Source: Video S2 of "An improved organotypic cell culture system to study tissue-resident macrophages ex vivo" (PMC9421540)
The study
The authors set up a protocol to culture macrophages from adult mouse brain, liver, peritoneum and lung without sorting the cells first. They plate single-cell suspensions on a polyethylenimine coating, add organ-specific growth factors, adjust oxygen, and change only part of the medium once.

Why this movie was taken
It follows how a culture develops. The cells come from 8-week-old female wild-type C57BL/6J mice. AM-LC medium contains GM-CSF and no added glucose; cultures in this imaging system are at atmospheric oxygen. Single-panel, label-free phase contrast (called bright-field in the caption), 10x objective, Incucyte S3, 37 °C, 5% CO2, one image every 2 h. Imaging began after the partial medium change on day 2 of culture; the printed clock runs from 0d 0h to 13d 6h. Scale bar 400 µm; field 1.75 x 1.29 mm.

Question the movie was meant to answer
How do the number, shape and distribution of the plated cells change over about two weeks?

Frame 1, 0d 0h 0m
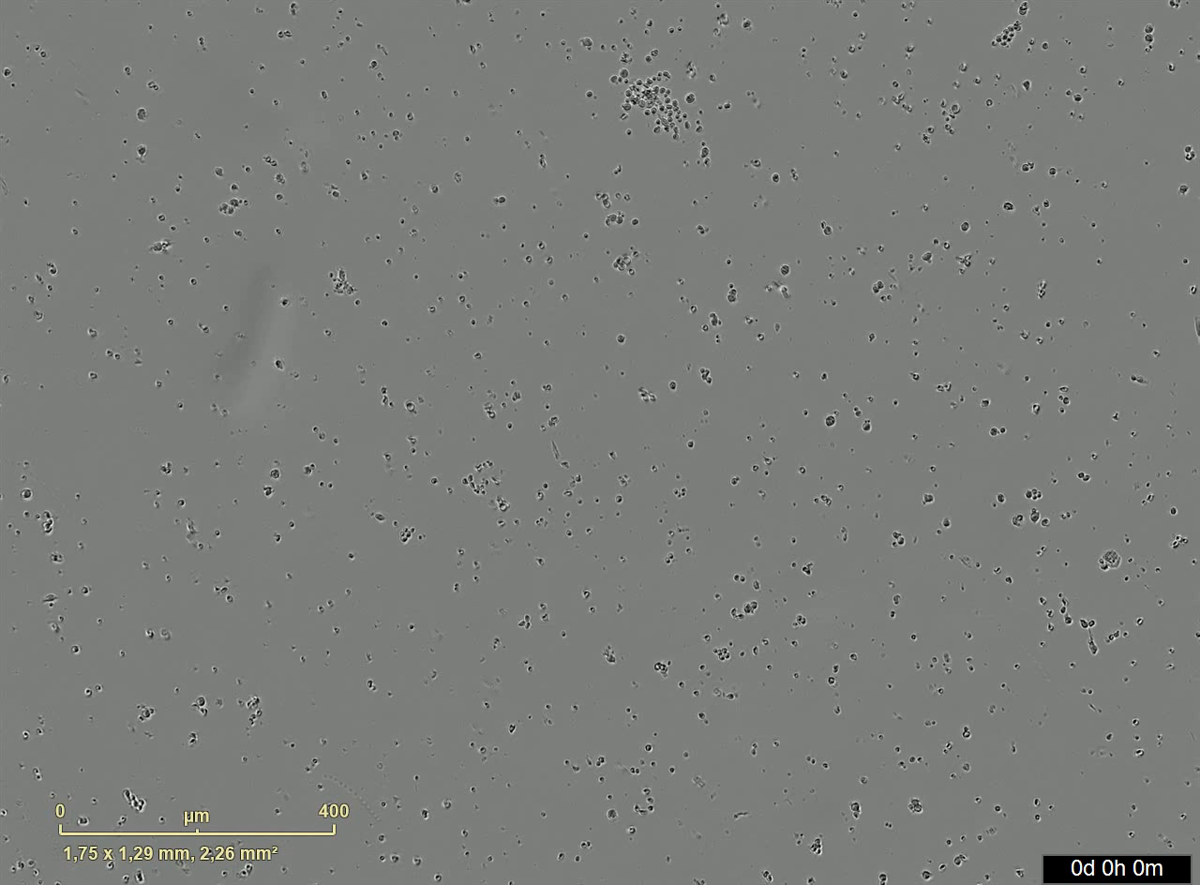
The culture is a mixed population of primary mouse cells from which the medium should favour macrophages; whether they come from lung or bone marrow is open. A companion culture filmed on the same schedule is far more crowded with debris and tissue-like clumps, as a crude lung digest would be, so this cleaner field leans toward bone marrow without proving it. In the lung, alveolar macrophages clear surfactant and debris and depend on GM-CSF, for which the alveolar epithelium is a major source (PMC4393158); GM-CSF induces PPARγ, which drives their maturation, and mature cells then self-renew (PMC9057586). In a lung culture, added GM-CSF would replace that epithelial source. In a bone marrow culture, M-CSF would drive progenitors to divide and become macrophages. Polyethylenimine gives either a positively charged surface to hold on to.

At the start, about two days after plating, the population is sparse and largely unspread. Most bodies are round, many only 5–10 µm across, fitting leukocytes, red cells or dying cells and fragments; fewer are larger, about 15–20 µm, and could be macrophages or their precursors, though phase contrast cannot identify them. Some sit in loose clusters, the largest with dozens of round cells, which may be incompletely dissociated or settled together rather than clonal. Very few cells have spread; the clearest is a tailed spindle toward the lower right, possibly a stromal cell or an early adherent macrophage. Much open substrate remains, so space is not yet limiting.

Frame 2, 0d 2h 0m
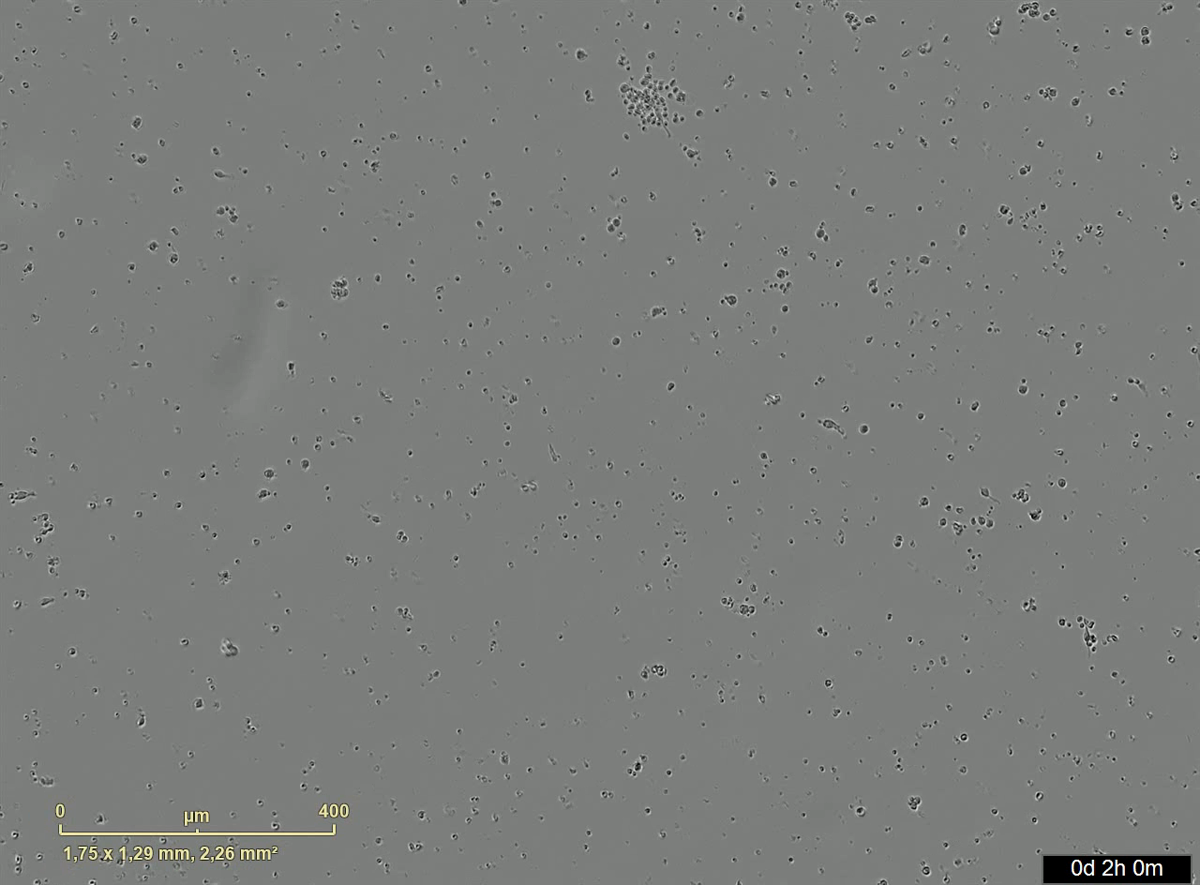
The culture is still sorting into cells that hold the substrate and cells that do not. The largest cluster and the tailed spindle toward the lower right keep their places, with loose round cells now lying over the spindle, while many small round bodies and several clumps have shifted or gone. One compact clump toward the right is no longer there, and another has appeared at lower left. Loosely held cells and fragments are probably being carried by the medium so soon after its partial change, though with 2 h between images crawling cannot be excluded for individual cells.

A few cells look drawn out, including a teardrop-shaped cell with a thin tail right of centre. It could be a round cell that has begun to polarise or simply one that drifted in, since a round cell lay about 17 µm away before. Polyethylenimine can hold cells by charge alone, but spreading requires live cells to push out their membrane by actin assembly. One irregular cluster at upper left has become more compact, suggesting its cells are rearranging or rolling together. Two hours is too short to infer growth, and most bodies remain round.

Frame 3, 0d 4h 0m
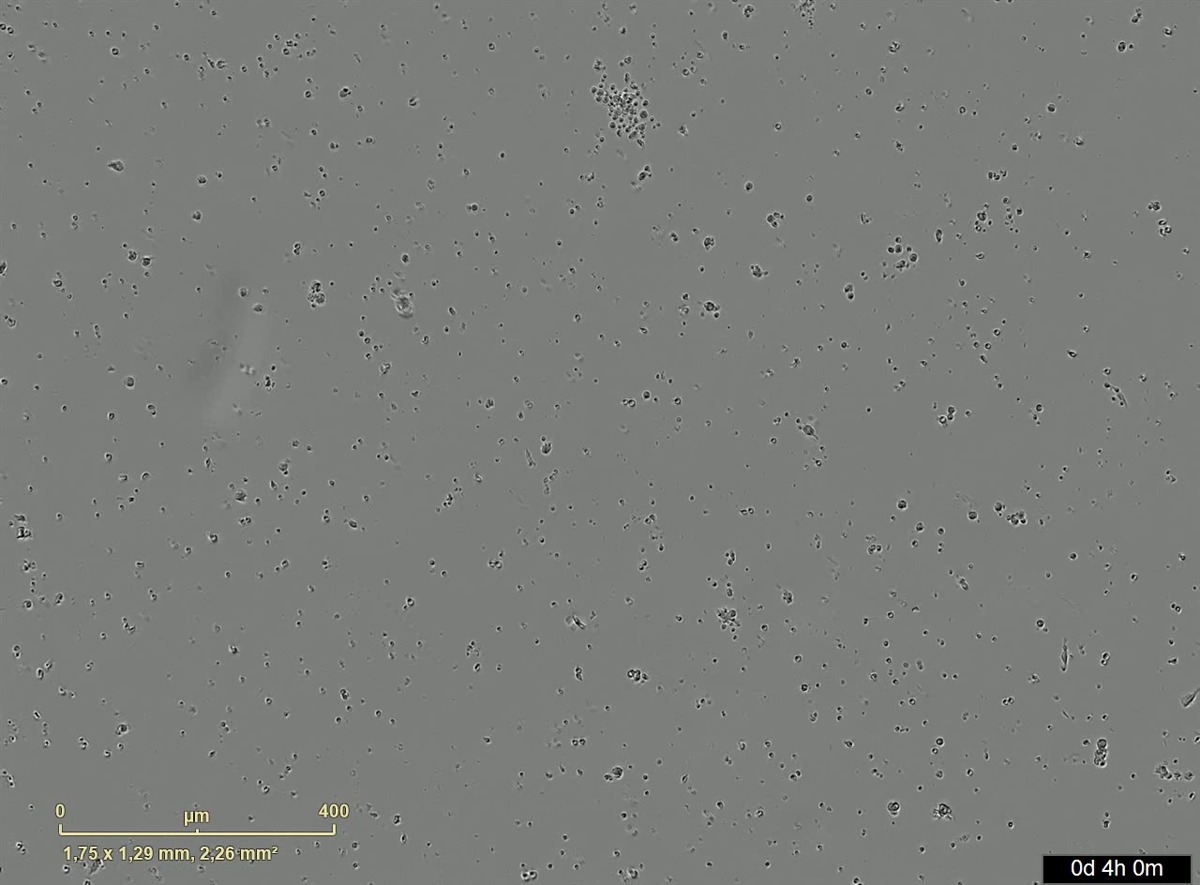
Adhesion is still separating a held minority from a loose majority. The large cluster, the compact cluster at upper left and the spindle at lower right have all shifted together by roughly 35 µm, which is stage repositioning rather than migration. Relative to these, many small round bodies have been reshuffled. The compact clump at lower left has gone, while a loose group of round cells and a large, irregular body, perhaps a cell aggregate, have appeared elsewhere. Such abrupt exchange fits drifting and settling better than crawling or division.

The upper-left cluster has loosened again, so its earlier compaction was not lasting and probably reflected weakly bound cells rearranging. The spindle at lower right, now about 45 µm long, has been uncovered as the round cells lying over it left. It held its place while its neighbours were carried off, which is the clearest sign of true adhesion so far. Its outline has changed from a body with one tail to a shape drawn out at both ends, so it is alive and remodelling its edges. Most cells remain round, with no clear evidence of proliferation.

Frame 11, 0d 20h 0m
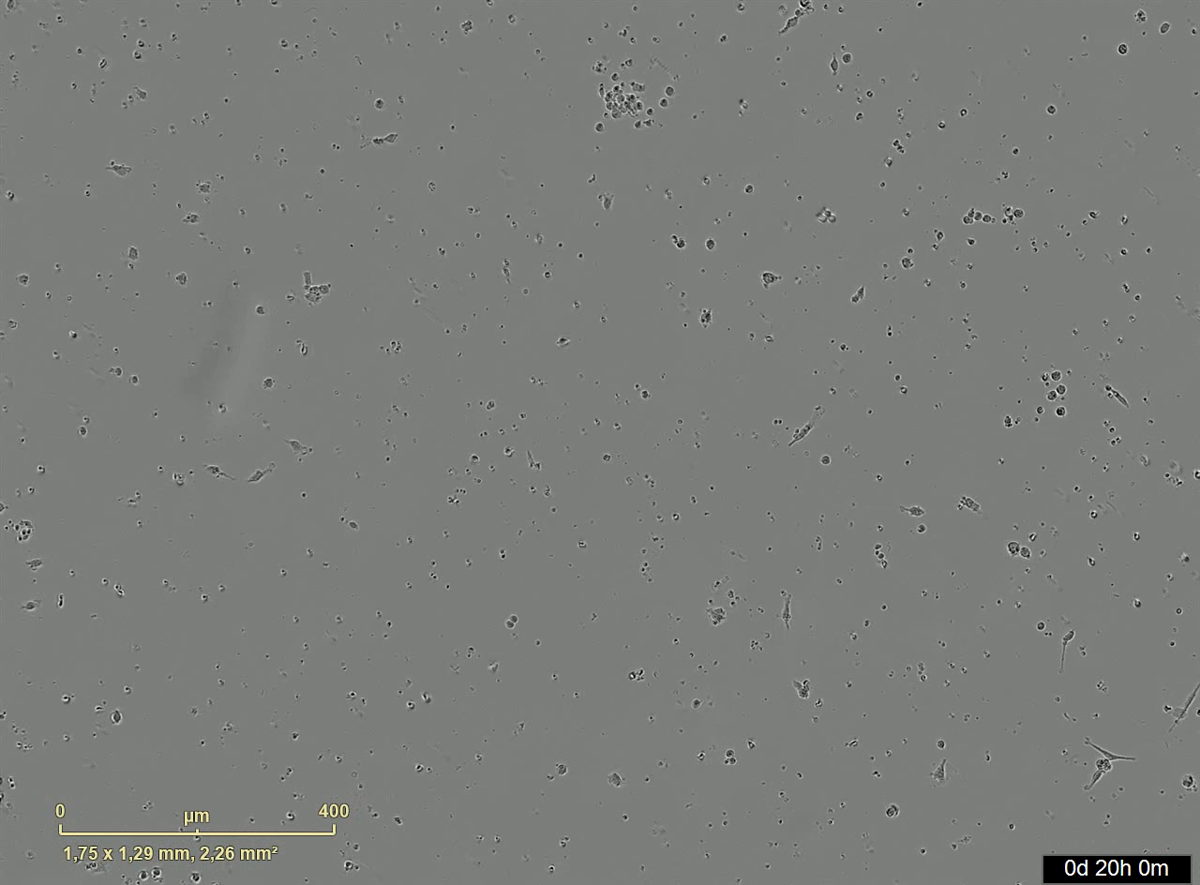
A minority of cells has moved from merely holding on to actively spreading and crawling, while the loosely held population thins out. Across the field, perhaps two dozen cells are now angular, spindle-shaped or branched. The spindle at lower right has lengthened, shortened to about 30 µm by 0d 14h and lengthened again to about 60 µm, while its body moved roughly 30 µm: a crawling cell that extends a tail and pulls it in, rather than one that spreads steadily. From the knot below it, cells have worked free: by 0d 14h a spindle and a long, thin cell lie against it, and now one forked cell and one spindle extend from what remains. Over 16 h this probably reflects integrin-based adhesion and actin-driven protrusion, with the added growth factor supporting survival if these are macrophages; stromal cells would look similar. On the left, a few elongated cells also change shape and position over several hours.

The number of bodies falls by about a fifth, and the large irregular body has gone. They may have drifted away, disintegrated or been engulfed, but no uptake can be resolved. The large cluster is sparser yet still holds round cells. Spreading and loss, rather than growth, dominate so far.

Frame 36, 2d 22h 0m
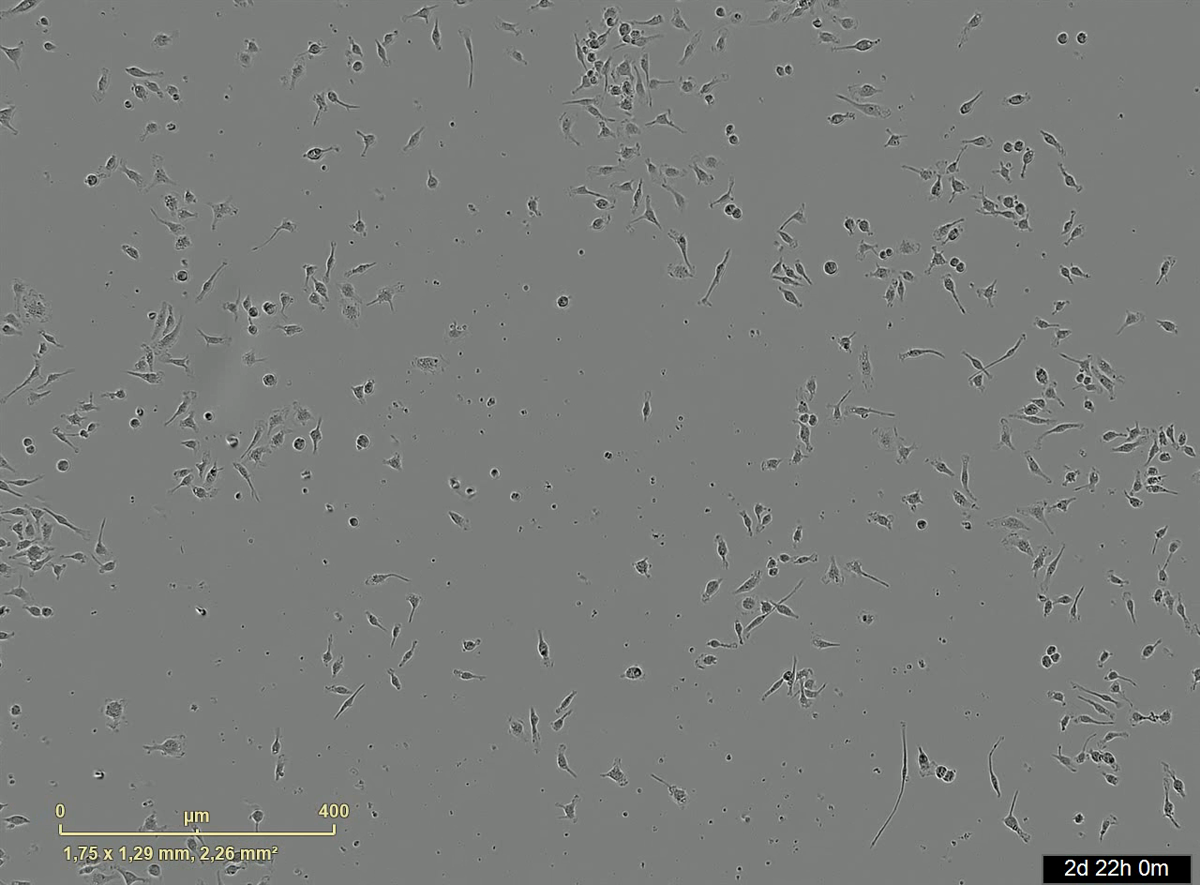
The culture has switched from attrition to expansion. Over 50 h, spread cells rise from about two dozen to a few hundred, but two processes share that rise. Many of the larger round cells seen earlier have flattened, since larger bodies of any shape rise only about 1.6-fold, from roughly 230 to 370, and some of the early ones were clumps or dying cells. The rest is probably proliferation: their number stays flat until about 1d 14h, then climbs at a rate that would double it in about 36 h from 2d 0h. Tight pairs of equal, round, dense cells now lie among the spindles, fitting cells that have just divided. If these are macrophages, the added growth factor is probably driving their cell cycle as well as their survival: GM-CSF in a lung culture, M-CSF in a bone marrow culture.

The new cells gather around earlier foci, notably the large cluster and the round-cell groups on the right, where one colony grows from about 15 cells to about 30 in the last day or so. Daughters therefore seem to stay near their parents, although migration or mutual attraction could add to this. Small debris is sparser in crowded areas than in the emptier centre, which would fit local phagocytosis, though no uptake is resolved.

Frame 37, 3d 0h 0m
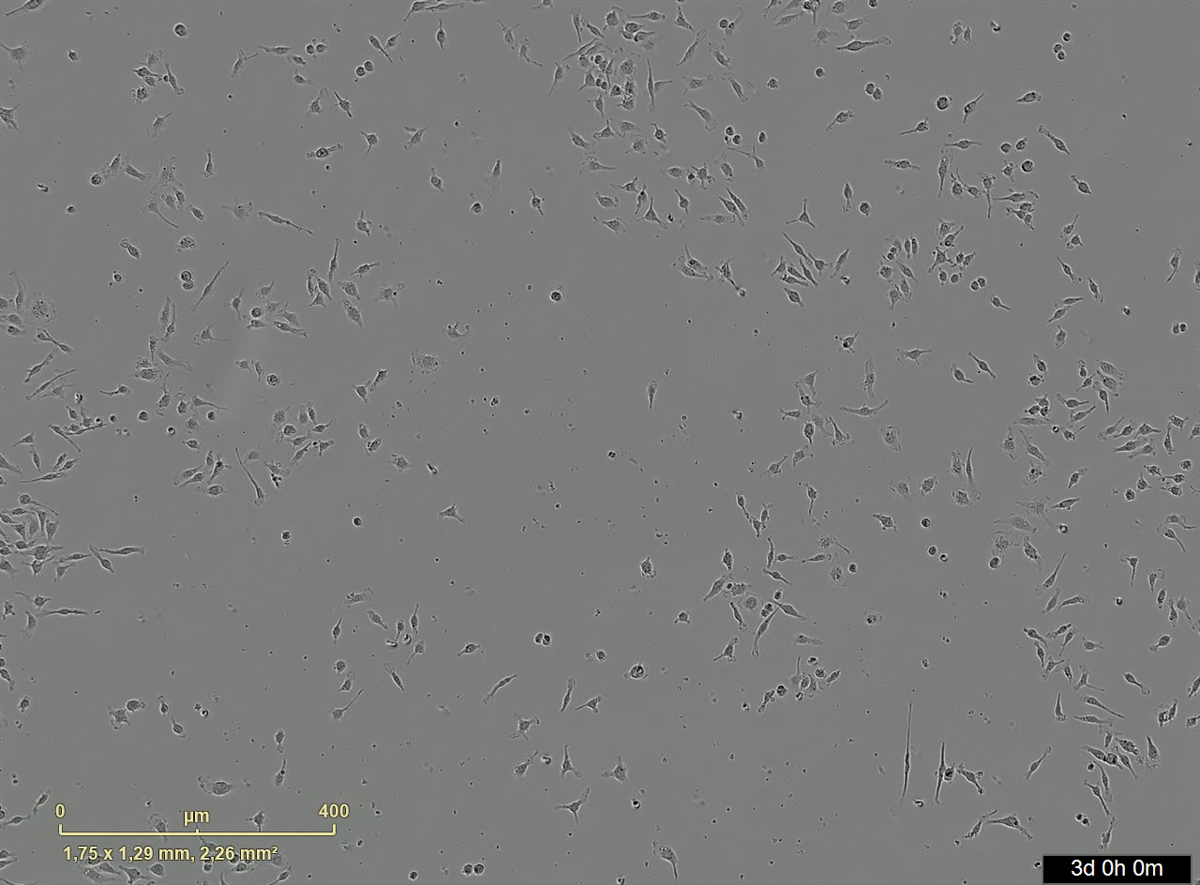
The cells are dividing and respreading quickly, which gives direct support for proliferation as the source of the rise. In the left part of the field, a large round cell about 20 µm across, just above a spread group, has given way to a touching pair of round cells. Two other isolated round cells each have two smaller, drawn-out or angular cells in their place, and a tight round pair from the previous frame has probably become two separated, spread cells. Rounding, splitting and reattachment within about 2 h fits mitosis, in which cells loosen their adhesions and daughters rebuild them through actin-driven protrusion. It also suggests many spindles here are recent daughters.

Spread cells turn and shift by roughly 20–30 µm, including two at the edge of the dense left group that now extend toward open substrate, so motility is blurring the foci. The centre stays sparse. Neither behaviour separates macrophages from other adherent cells.

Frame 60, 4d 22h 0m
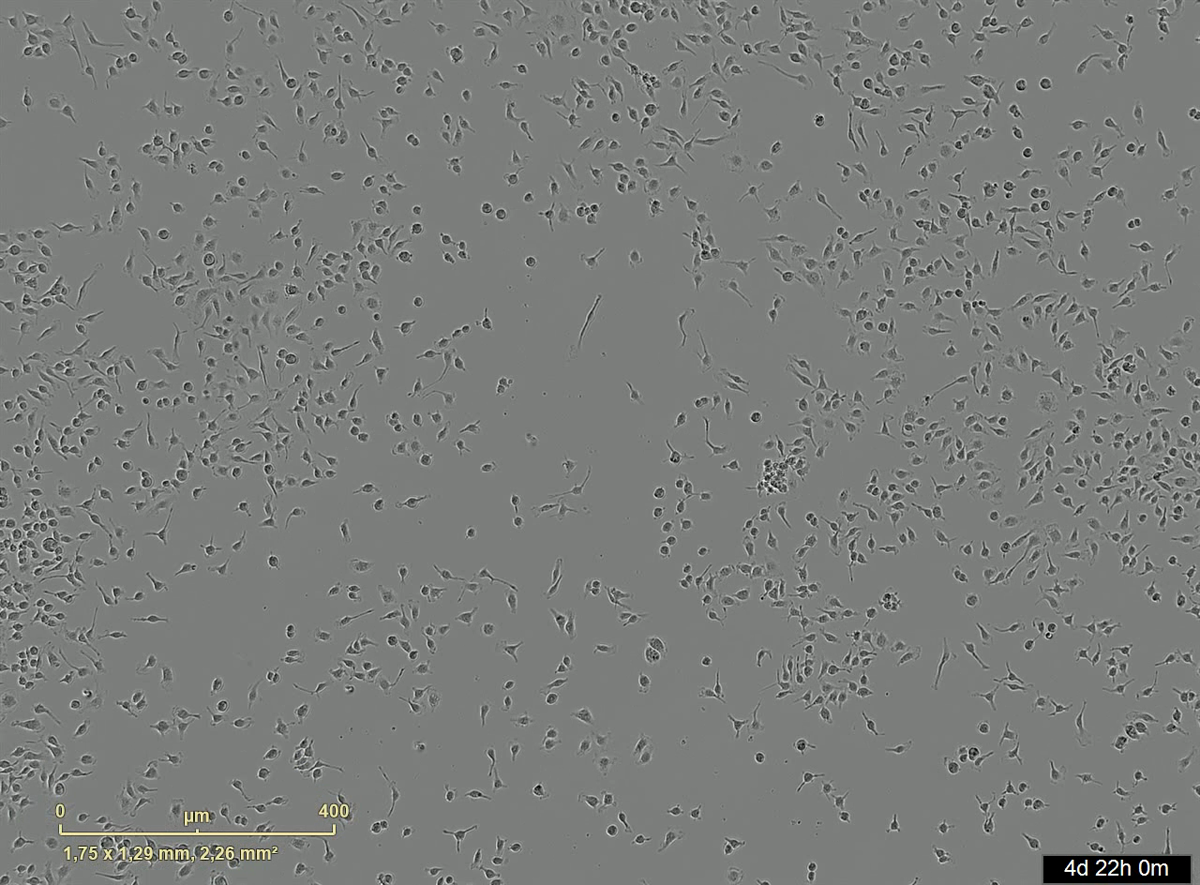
The culture is in sustained expansion, and the daughters are spreading out from the early foci. Over 46 h the population rises a little more than twofold, to about 900–1,100 cells, a net doubling time of about 40 h. The rise has slowed in the last few hours. Touching pairs of equal, round cells persist among the spindles, so division probably continues, supported by the growth factor in the medium. Many cells look shorter and cover roughly 15% less area than at day 3, which would fit frequent division with less time to spread.

The foci now merge into broad populations on both sides, while the centre remains sparse but fills from about 10 to about 50 cells, some long and thin. The cells stay mostly separate, unlike a cohesive epithelial sheet. About two-thirds of the small debris has gone, which fits motile phagocytes clearing it, though drift or breakdown could contribute; specks remain in the thinly populated centre. A knot of small, dense bodies about 60 µm across lies among spread cells on the right. It was not there 2 h earlier, when only a few spread cells occupied the spot, so it has probably settled from the medium as a floating aggregate of live or dying cells rather than been gathered by its neighbours.

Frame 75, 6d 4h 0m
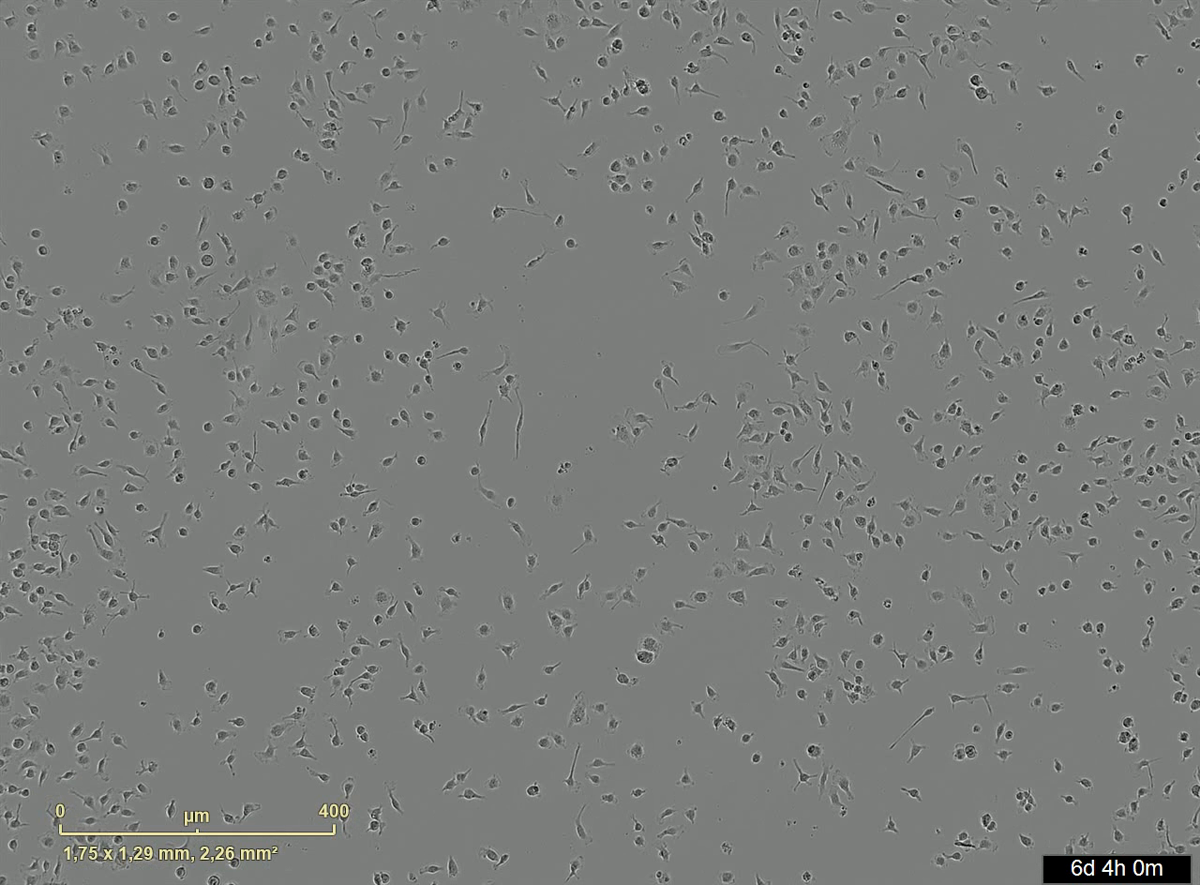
The culture has passed its peak. Cell number holds level until about 5d 8h, then falls, ending perhaps 10–20% lower over 30 h in which the earlier rate would have added about two-thirds more. Both the upper right and the dense left edge thin by roughly 30%, while the centre stays about as sparse as before. Loss therefore falls mainly on the crowded areas; migration may help even out the spacing but would not explain the missing growth.

Touching round pairs remain, so some cells probably still divide, offset by loss or a slower cell cycle. Small, dark, grainy and lobed bodies among healthy-looking neighbours fit dying cells, although cells loaded with engulfed material could look similar. Bare substrate remains, so space is not the limit; growth factor or nutrient depletion after the single partial medium change is a plausible cause. In other work, alveolar macrophage-like cells deprived of GM-CSF decline rapidly in number (PMC9057586). The knot of dense bodies was gone within 2 h, replaced by a group of perhaps 15 separate round and spreading cells that later moved apart. A settled aggregate that attached and dispersed explains this best, though neighbours closing over and clearing debris is possible. A few cells are now broad, flat and granular, perhaps more mature macrophages or stromal cells.

